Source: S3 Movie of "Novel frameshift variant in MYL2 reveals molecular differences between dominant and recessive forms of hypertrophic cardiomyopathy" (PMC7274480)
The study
The authors study a MYL2 (myosin regulatory light chain) variant found in a family with infant heart disease. In Drosophila, they knock down the fly counterpart, Mlc2, by RNAi in the heart, express normal or variant human MYL2 in its place, and film the heart.

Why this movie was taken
It is one of five movies, one per genotype. This is a living third-instar larva in which Hand-GAL4 drives Mlc2 RNAi together with normal (wild-type) human MYL2; larvae were raised at 29°C. The same driver expresses CD8-mCherry (red), a membrane marker that labels heart muscle cells and the neighbouring pericardial cells. Single panel, fluorescence microscope, larva stuck to tape with its dorsal side to the camera; the heart was imaged between the posterior denticle belts A7-A8. The methods state 15 s recordings; the frame interval is not given, and no clock or scale bar is visible in the first and last frames. Heart width was measured at its widest and narrowest.

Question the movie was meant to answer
How does the heart tube move in this genotype, and how much does its width change over time?

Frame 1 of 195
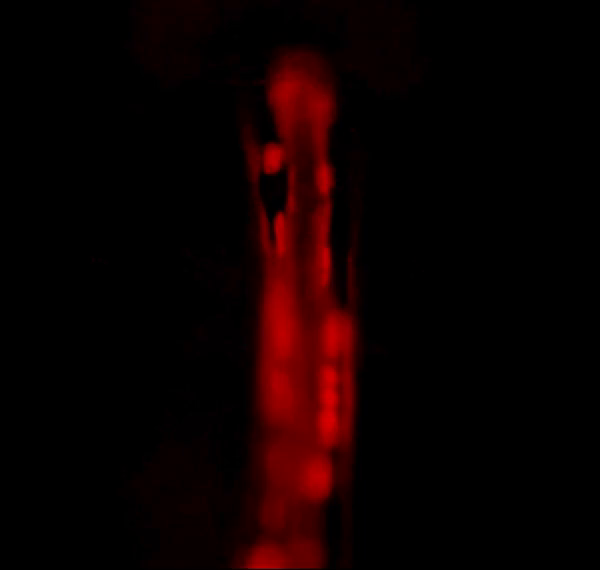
This is the larval fly's heart, a muscular tube beneath the dorsal skin that pumps hemolymph through an open circulation. Paired cardiomyocytes form its walls, and CD8-mCherry outlines two of these walls flanking a dimmer central channel, the lumen. Beaded, rounded bodies along the tube are probably pericardial cells, the nephrocytes that filter hemolymph and carry the same driver. Thin labelled strands leave the tube on both sides around dark gaps; they may be suspending fibres or stretched pericardial membranes.

In other work, each beat begins when calcium lets myosin heads pull on actin, the circumferential myofibrils shorten and the lumen narrows; relaxation and elastic recoil then reopen it. The regulatory light chain braces the myosin lever arm and tunes force. Here the cardiac cells have their own Mlc2 knocked down while making normal human MYL2, so the movie asks whether the human protein can stand in, judged by how far the walls travel between widest and narrowest.

The tube now has an open-looking lumen, clearest where both walls are sharp and blurred elsewhere because the tissue lies out of focus. The heart is therefore continuous and patent, but one frame cannot tell whether it is relaxed, contracting or weakly beating.

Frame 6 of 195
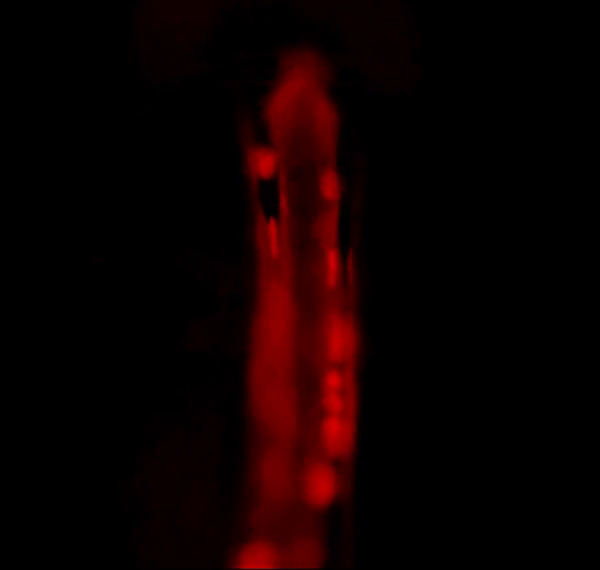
The heart is relaxing and refilling, so the first frame caught it nearer the narrow end of its cycle. The two walls swing apart together, the labelled tube becomes roughly a third wider where its edges are sharpest, and the lumen between them broadens and darkens. Most of this travel is done by frame 5, and the walls barely move by frame 6, so the tube is near its widest.

Underneath, calcium is probably being cleared and myosin heads are releasing actin, letting stored elastic tension pull the walls open and draw hemolymph in. The strands flanking the tube hardly move as the walls approach them, so the dark gaps narrow: this is true widening, not sideways drift. The attached, probably pericardial, cells ride outward and also slip slightly along the axis.

This substantial excursion implies that the preceding shortening was real, consistent with human MYL2 supporting contraction, though a full beat is still needed to judge it.

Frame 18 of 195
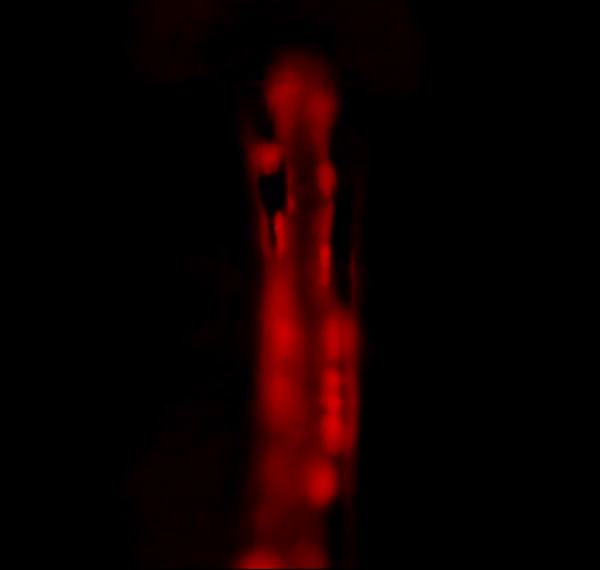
The heart is beating regularly, completing three strokes of much the same depth. Near its rounded end the segment is narrow at frame 8, reopens by 10, is narrow again at 11, stays wide from 14 to 16 and closes by 17–18. Each stroke takes away about a fifth to a quarter of the tube's width. Frames 11 to 13 are one held image, so that stroke is not a long contraction. Both walls move inward and the side gaps widen while the outer strands stay nearly still, so this is true shortening around the circumference.

The rounded end changes shape with each cycle, and the attached cells slide along the axis as the walls close, so the muscle probably shortens or is tugged lengthwise as well.

The farther segment does something extra at 17–18: its walls draw in by about a quarter and brighten, although it kept widening through the two previous strokes. This may be a stronger contraction there, or a change in tissue depth or posture.

Repeated calcium-driven cross-bridge cycling is the likely cause of the beat, consistent with myosin carrying human MYL2 supporting it.

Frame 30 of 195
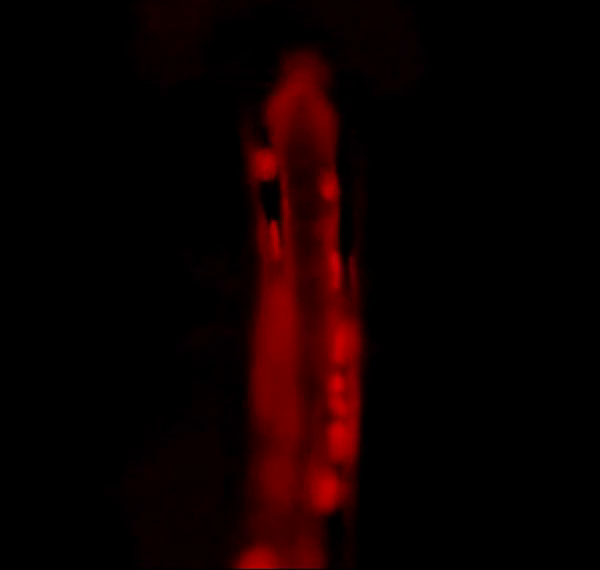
The heart shows two rhythms at once: quick strokes, and a slower drawing-in of the farther segment. Near the rounded end the segment reopens by frame 20, is caught partly narrowed at 21–23 (one held image), is wide at 25–26, contracts strongly at 28 and is wide by 30. The farther walls stay about a quarter closer together from 18 to 25, part gradually from 26 and are widest at 30, so they remain drawn in while the near segment refills and beats again.

The farther lumen nevertheless narrows at 28 and opens by 30 in step with the near one. A travelling beat therefore does not explain the lasting drawing-in. A slower tonic contraction of these cardiomyocytes is possible, but so is passive deformation as the larva strains against the tape: in other work, alary muscles deform strongly and internal organs move out of step with the body wall during crawling (PMC10822924). A focus shift could add to the bright, blurred wall.

Cells attached near the two ends draw together by a few percent while the farther segment is drawn in, then separate, supporting real lengthwise shortening. Both segments reopen fully.

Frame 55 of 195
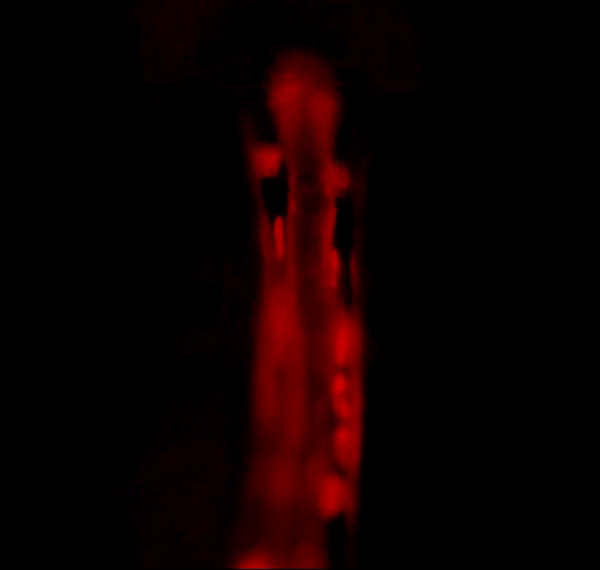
The heart keeps beating at a steady depth. Near the rounded end the segment is narrow at frames 31, 38, 41, 46–47 and 55, and refills to nearly the same width at 36, 40, 45, 50 and 54. It therefore contracts about every four to seven frames, though frames 31–33, 41–43 and 51–53 are each one held image and strokes may be clipped there. At 55 the tube is about a fifth narrower than at 30.

The farther segment now stays broad, without the lasting drawing-in seen before frame 30. Its lumen narrows and opens in step with the near lumen, so calcium-driven activation reaches both regions within about one frame.

As the near segment narrows, the rounded end becomes broader and blunter, with a faint central cleft at frames 43 and 55. Hemolymph displaced from the closing segment may be filling it, or the muscle may be sliding along the axis. The attached, probably pericardial, cell on one wall bulges outward at 55, suggesting that it rolls on a flexible attachment rather than contracting itself.

Repeated full reopening shows cross-bridges releasing between strokes in hearts making human MYL2.

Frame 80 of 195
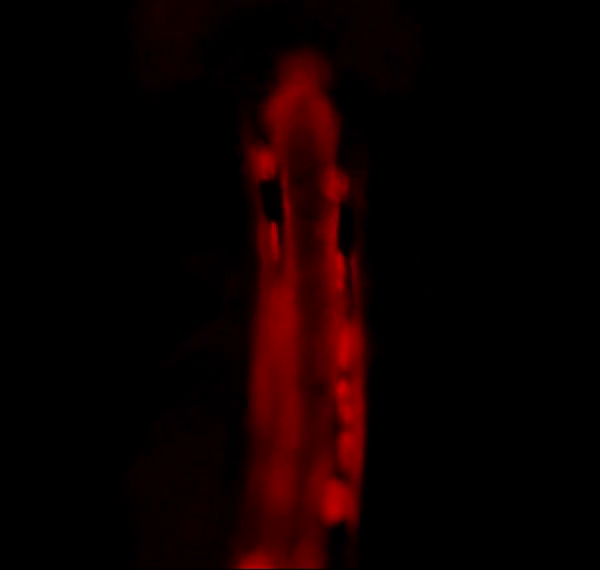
The heart continues to contract and relax between nearly the same two widths. Near the rounded end it is narrow at frames 55–56, 60, 64–65, 69–74 and 78, and wide at 58, 61–63, 67–68, 77 and 80. The contracted state is roughly a fifth narrower in outline; the narrowing at 78 is slightly shallower. Such repeatable endpoints suggest that cross-bridges made with human MYL2 generate fairly consistent force and release it well enough for refilling. The long narrow stretch at 69–74 spans a held image (71–73), so a brief reopening may be missing there and it need not be a prolonged contraction.

On contraction, the attached cells on both sides shift together toward the rounded end, which becomes blunt; on relaxation they slip back and an arched lumen reappears there. This favours the muscle sliding along its axis as part of that shape change, though displaced hemolymph may contribute.

The farther segment stays broad and its lumen pulses in step. The probable pericardial cell is less bulged at 72 than at 55 despite similar narrowing, so its shape does not simply follow the wall and may depend on tissue depth.

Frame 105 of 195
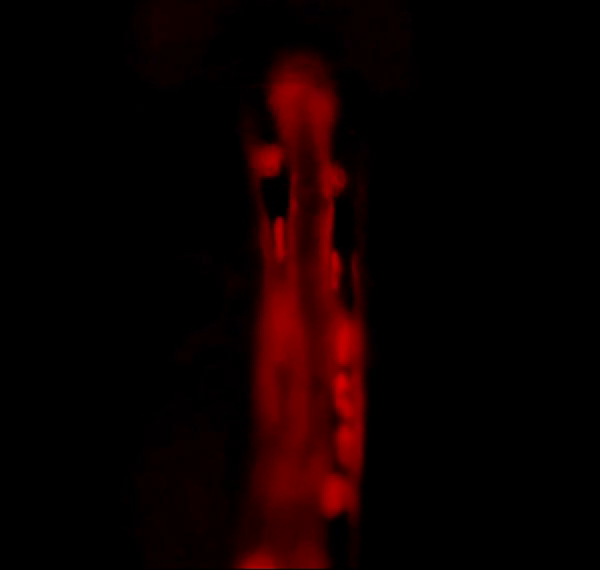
The heart keeps its beat, and the stroke at frame 105 is one of several of similar depth. Near the rounded end the segment is narrow at 81–83, 87, 96 and 105, so the intermediate widths at 84, 88 and 97 are the heart refilling rather than beating weakly. A further stroke is caught part-way at 91–93. At 100 the walls have begun to close, yet 101 is fully open; images appear to be missing between tens of frames, so that stroke probably fell in the gap.

From 103 to 105 the tube loses roughly a quarter of its width in two frames, so cross-bridges in these human-MYL2 hearts probably engage quickly. The farther lumen narrows with it, and no delay between segments is evident.

As the walls close at 105, the side gaps open against nearly still outer strands. Attached cells shift toward the rounded end, including the far ones, so axial sliding accompanies the squeeze.

The probable pericardial cell is slender at 88, when the tube is fairly wide, but strongly bulged at 105, so its shape varies from stroke to stroke.

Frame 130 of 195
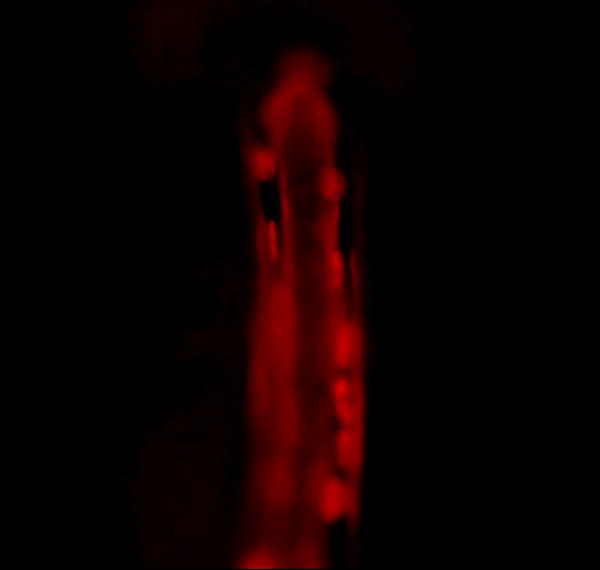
The heart refills from the contraction at frame 105 and goes on to complete four more clear strokes. Near the rounded end the segment is narrow at 110, 115, 119 and 128, with a further narrowing at 121–124 that spans a held image; it is wide at 108, 111–113, 118, 126 and 130. All these strokes reach about the same narrow width, losing roughly a fifth to a quarter of the open tube. The tube regains its wide state each time, so myosin carrying human MYL2 probably releases actin fully enough for elastic recoil to restore filling. Closing and reopening each take about one to two frames.

During refilling, attached cells on both sides slip away from the rounded end by similar amounts, while the arched lumen returns there. This interval therefore shows mainly axial sliding and adds little support for lengthwise shortening. The farther segment stays broad, with its lumen pulsing in step with the near one.

The probable pericardial cell bulges at 126 but is slender at 109, although tube width is similar. Its shape may follow beat phase, tissue depth or focus rather than wall position alone.

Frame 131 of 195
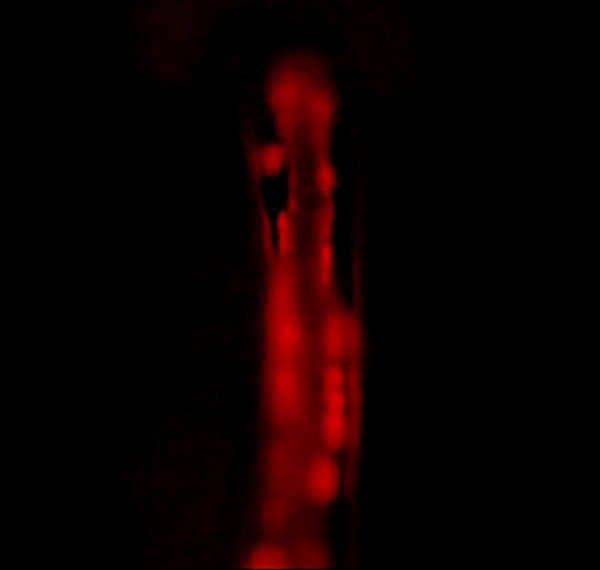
The heart contracts near its rounded end while its farther segment is abruptly drawn in. From the wide state at frame 130, the near segment loses about a fifth to a quarter of its width by the next image. Calcium has probably just activated the myofibrils, and myosin carrying human MYL2 is pulling. The change looks instantaneous, but images seem to be missing at this point in the recording, so its speed cannot be read from one step.

The farther segment changes even more: its walls come in by about a quarter, brighten, and the beaded, probably pericardial, cells pull away from a nearly still outer strand. During the preceding strokes its outline hardly moved, so this resembles the drawing-in at frames 17–18 more than an ordinary beat. Slower tonic shortening, or passive tugging as the body wall shifts, could be added to the beat; the brighter wall may be bunched membrane or tissue moving into focus.

Attached cells slide toward the rounded end, the most distant ones two to three times as far as the nearest. This gradient supports lengthwise shortening, by a few percent, on top of axial sliding.

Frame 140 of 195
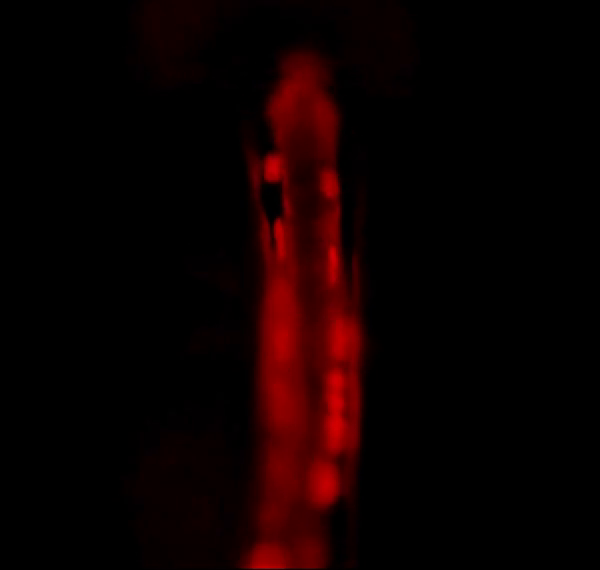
The near segment completes a full beat while the farther segment relaxes slowly. Near the rounded end the tube opens through frame 134 to its widest at 135–136, about a third wider than at 131, closes completely at 138, to slightly less than its width at 131, and has largely reopened by 140. Frames 131–133 are one held image, so no hold in contraction can be inferred.

The farther walls are still drawn in at 135, part by about a tenth to 137 and only a little more to 140, with no full return to their earlier width. Yet the farther lumen opens at 135–136 and narrows at 138 in step with the near one. The beat therefore reaches both regions together, while a slower process holds the farther outline in. Calcium may clear incompletely in those cardiomyocytes, or alary muscles and surrounding tissue may be pulling on the tube.

At 135 the near attached cells have slid away from the rounded end while distant ones have not followed, so the spacing between them is a few percent shorter. This fits lengthwise tension persisting in the farther segment. Near refilling takes about two frames, so relaxation with human MYL2 can be quick.

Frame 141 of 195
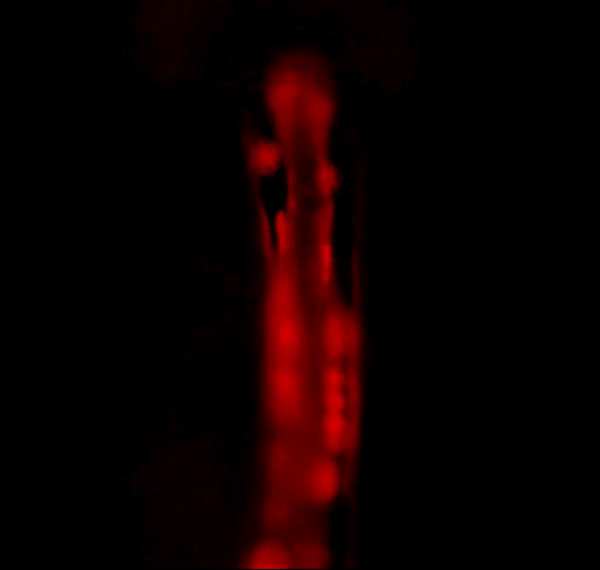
The segment near the rounded end has contracted again, losing roughly a fifth of its width since frame 140. Both walls move inward while the outer strands barely move, so the side gaps open and the narrowing is genuine. The stroke follows the full closure at 138 by about three displayed frames, although images may be missing between 140 and 141. Cross-bridges carrying human MYL2 are probably engaging synchronously around this segment as calcium rises.

The farther lumen narrows in the same step, so both regions are activated together at this resolution. The farther walls come in by about a tenth, mostly along one side, reversing the slow widening of frames 131–140.

Near attached cells slide toward the blunted end, on one side clearly farther than the distant cells, the reverse of frame 131; axial sliding is clear, but lengthwise shortening is not.

One probable pericardial cell rounds up and swings outward as its wall closes, which again fits a flexible attachment, though focus may contribute.

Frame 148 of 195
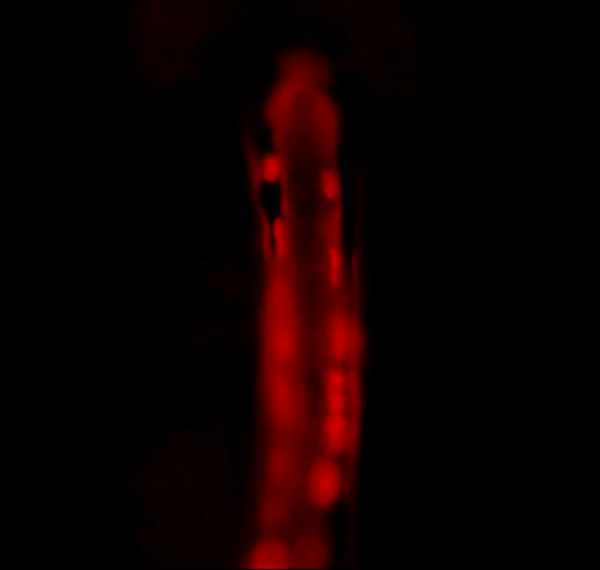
The near segment relaxes from its contraction, and the farther lumen opens with it while the farther walls relax more slowly. Near the rounded end the tube is still tight at frame 144, opens abruptly by 145 and reaches a plateau at 146–148, about a third wider than at 141. Frames 141–143 are one held image, but 144 is a separate view at the same width, so this closure was either held briefly or repeated unseen. Within the segment, the walls nearest the rounded end part first; the elongated cells attached farther along separate mostly at 146–148.

The farther outline stays slightly more drawn in at 144–146, opening a gap beside the nearly still outer strand, then widens by 148. Its lumen, however, begins to open at 145, as the near one does. The beat itself is thus nearly synchronous along the tube, and the slower wall movement may reflect residual tension or tissue being pulled, rather than a later beat.

As the arched lumen returns, near attached cells slip away from the rounded end while distant ones barely move. The probable pericardial cells become compact again, consistent with release from stretch or a focus change.

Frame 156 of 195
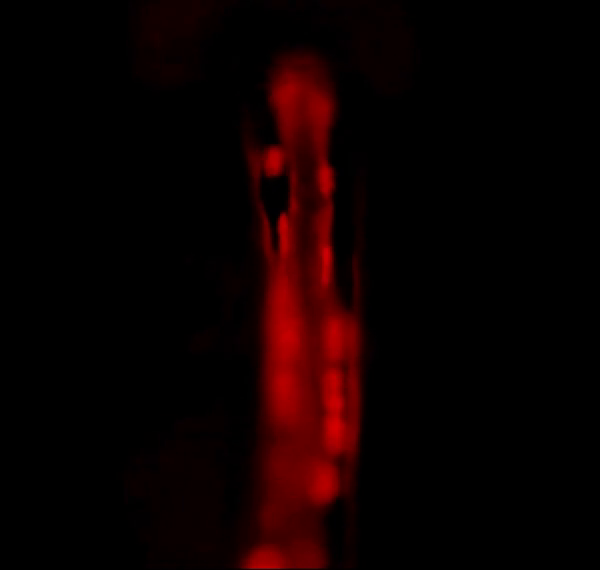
The heart makes two full strokes of nearly the same depth. The segment near the rounded end is caught half-closed at frame 149, closes completely at 150 and is wide by 151–154. It closes again by 155 and tightens slightly at 156, to roughly a quarter narrower, while the outer strands stay nearly still and the side gaps open. The width at 149 is therefore the start of a strong beat, not a weak one. Reopening from 150 to 151 looks instantaneous, but images seem to be missing there.

The farther lumen narrows at 150 and again at 155–156, in step with the near one. Its outline draws in slightly at 150 and more at 156, mostly after the near walls have closed at 155. A short conduction delay of less than about one frame is possible, but slower wall movement in the farther region could give the same impression.

Near and distant attached cells both slide toward the blunting end by similar amounts at 155–156, so this stroke shows axial sliding with little overall shortening. Cardiomyocytes making human MYL2 reach similar extremes of width on both strokes.

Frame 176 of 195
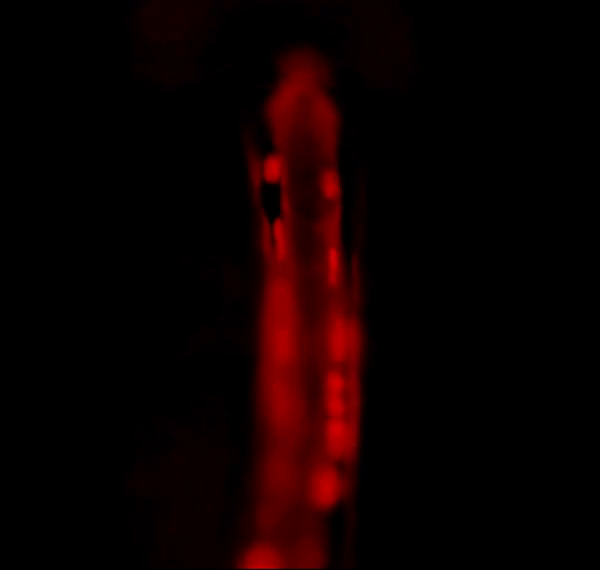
The heart refills from the strong stroke at 156 and makes at least two more of full depth. The near segment is wide by frame 159, caught partly narrowed at 161–163 (one held image), open at 164–166, fully closed at 167 and reopened by 169–170. It is closed again at 171–174, about a quarter narrower in outline, and open from 175. Because 171–173 repeat one image, this closure may be shorter than it looks.

The farther lumen narrows at 167 and again at 171–174 along with the near one, so neither stroke is confined to the rounded end. The farther outline behaves differently: it is tightest at 167–168, then broad again at 171–176 despite the second stroke. The slower drawing-in is thus added to some beats and absent from others, as tonic shortening or movement of the surrounding tissue would produce.

At 171–174 the near attached cells sit toward the blunted end, while the elongated cells farther along remain apart. Bulging of a near pericardial cell at 166, just before closure, probably reflects tissue rolling or motion during capture. Both segments are open at 176, so cardiomyocytes with human MYL2 still relax fully.

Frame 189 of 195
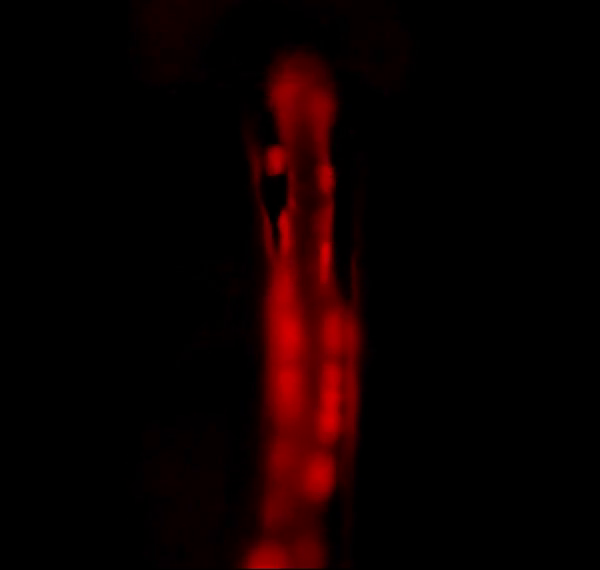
The heart makes three full strokes, and its farther segment is abruptly drawn in again at the second. Near the rounded end the tube closes at 178–179, is still opening at 180, is mostly open at 181–183 (one held image), closes at 184, is wide at 185–188 and closes once more at 189, about a fifth narrower in outline than at 176. All three closures reach similar widths.

The farther walls stay broad through the first stroke, although their lumen narrows with it at 179, and are widest at 181–183. At 184 they come in by about a fifth and brighten, and then stay drawn in through 189 while the near segment refills and beats again. This repeats the sustained change at frames 17–18 and 131. Tonic shortening or slowed calcium clearance in those cardiomyocytes could cause it, as could the body wall or alary muscles pulling on the tube.

At 184, distant attached cells slide toward the rounded end and remain there as near ones slip back by 185–187, shortening their spacing by about 3%, clear support for lengthwise shortening.

The probable pericardial cell bulges at 179–180, as its wall closes and begins to reopen. Cardiomyocytes making human MYL2 still contract strongly late in the recording.

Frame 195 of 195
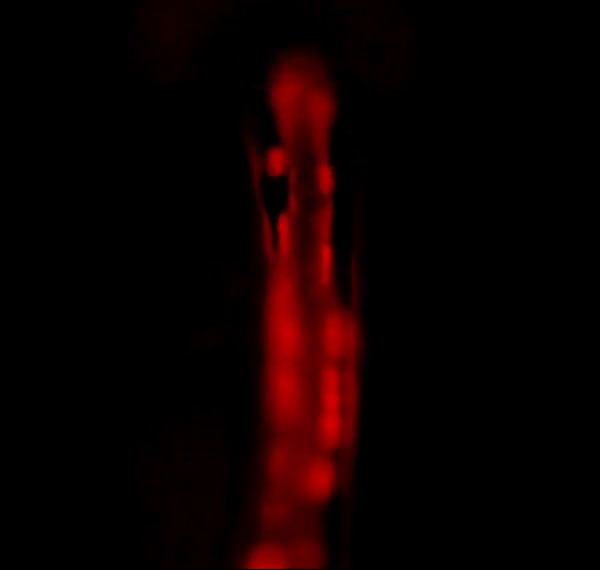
The heart releases one strong contraction and completes another, still reaching a similar narrow width as the recording ends. The near segment is equally tight at frames 189 and 190, is fully open at 191 as the arched lumen returns, is partly closed at 194 and loses about a quarter of its open width by 195. Reopening looks instantaneous, but images seem to be missing between 190 and 191. Frame 194 was probably caught as calcium was recruiting cross-bridges, so an intermediate width need not mean a weak beat.

The farther outline stays drawn in and barely moves, yet the lumen inside it opens at 191 and narrows again by 195 in step with the near segment. The beat therefore continues in both regions on top of the sustained drawing-in. As the near segment closes, its attached cells slide toward the rounded end while the elongated cells lag or slip the other way. The wall between them therefore lengthens by several percent: circumferential squeezing is not always accompanied by local lengthwise shortening.

Cardiomyocytes making human MYL2 thus alternate repeatedly between wide filling and roughly one-quarter narrowing. This is consistent with functional replacement, but proving rescue requires the knockdown-only comparison.

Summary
The larval heart is a muscular tube whose paired cardiomyocytes narrow the lumen to expel hemolymph, then relax to refill. CD8-mCherry shows the walls and attached, probably pericardial, cells. Through all 195 frames the segment near the rounded end makes about 36 recognisable narrowings, typically four to seven frames apart. Closing usually takes one to two frames and reopening about two. Most strokes reach nearly the same narrow width, and no progressive dilation or failure appears. Calcium-driven cross-bridge attachment probably explains the closures, with calcium clearance and elastic recoil behind reopening; neither was imaged.

The farther lumen pulses in step with the near one, within about one frame. Its outline also shows slower changes: it is drawn in and brighter at 17–29, abruptly again at 131 and at 184, and broad between about 30 and 130. Walls close while the outer strands stay nearly still, so the narrowing is genuine. Attached cells slide toward the rounded end with each stroke, showing axial pull too.

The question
The heart moves by regular narrowing and refilling. In the sharpest segment each full stroke removes roughly a quarter of the tube's outer width, and about 25–30% of the distance between wall centres, from the first frames to the last. Full strokes occur, for example, at 8, 38, 87, 105, 138, 150, 167, 179 and 195; wide states recur at 6, 30, 80, 101, 130, 148 and 176.

Amplitude is relative because there is no scale bar. The first three frames of each ten are one repeated image and the step into them is unusually large, so exact timing and single-step speeds there are unreliable. If the 195 frames span the stated 15 s, the heart beats at least about 2.4 times per second.

The movie is consistent with human MYL2 supporting contraction, but it cannot show rescue alone: the paper's knockdown-only heart also visibly narrows and refills. Judging rescue needs calibrated widths from several larvae per genotype.

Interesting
1. The farther segment adds slow, sustained drawing-in to a beat it shares with the near segment (17–29, 131–140, 184–195). Tonic contraction could cause this, as could body-wall movement, alary-muscle pull or focus; alary muscles deform strongly in crawling larvae (PMC10822924). Confidence is high that it outlasts single beats, low for its cause. Cardiac GCaMP with a body-wall marker, in three dimensions, would separate them.

2. Stroke depth is strikingly uniform: apparent weak beats are mostly strokes seen part-way or clipped at repeated images (149 leads to full closure at 150; 137–139 contains a full stroke at 138). This could mean near-complete calcium release and recovery on every beat, or a mechanical stop. Confidence is moderate. Imaging at a higher, constant frame rate with calcium would test it.

3. Lengthwise strain varies by place and phase: attached cells draw together at 131 and 184–187, but near wall spacing lengthens at 195. One region may stretch another, or oblique myofibrils may shorten the tube. Confidence is moderate for sliding, low for cause, since attached cells can swing. Labelled Z-discs tracked in three dimensions would separate these.

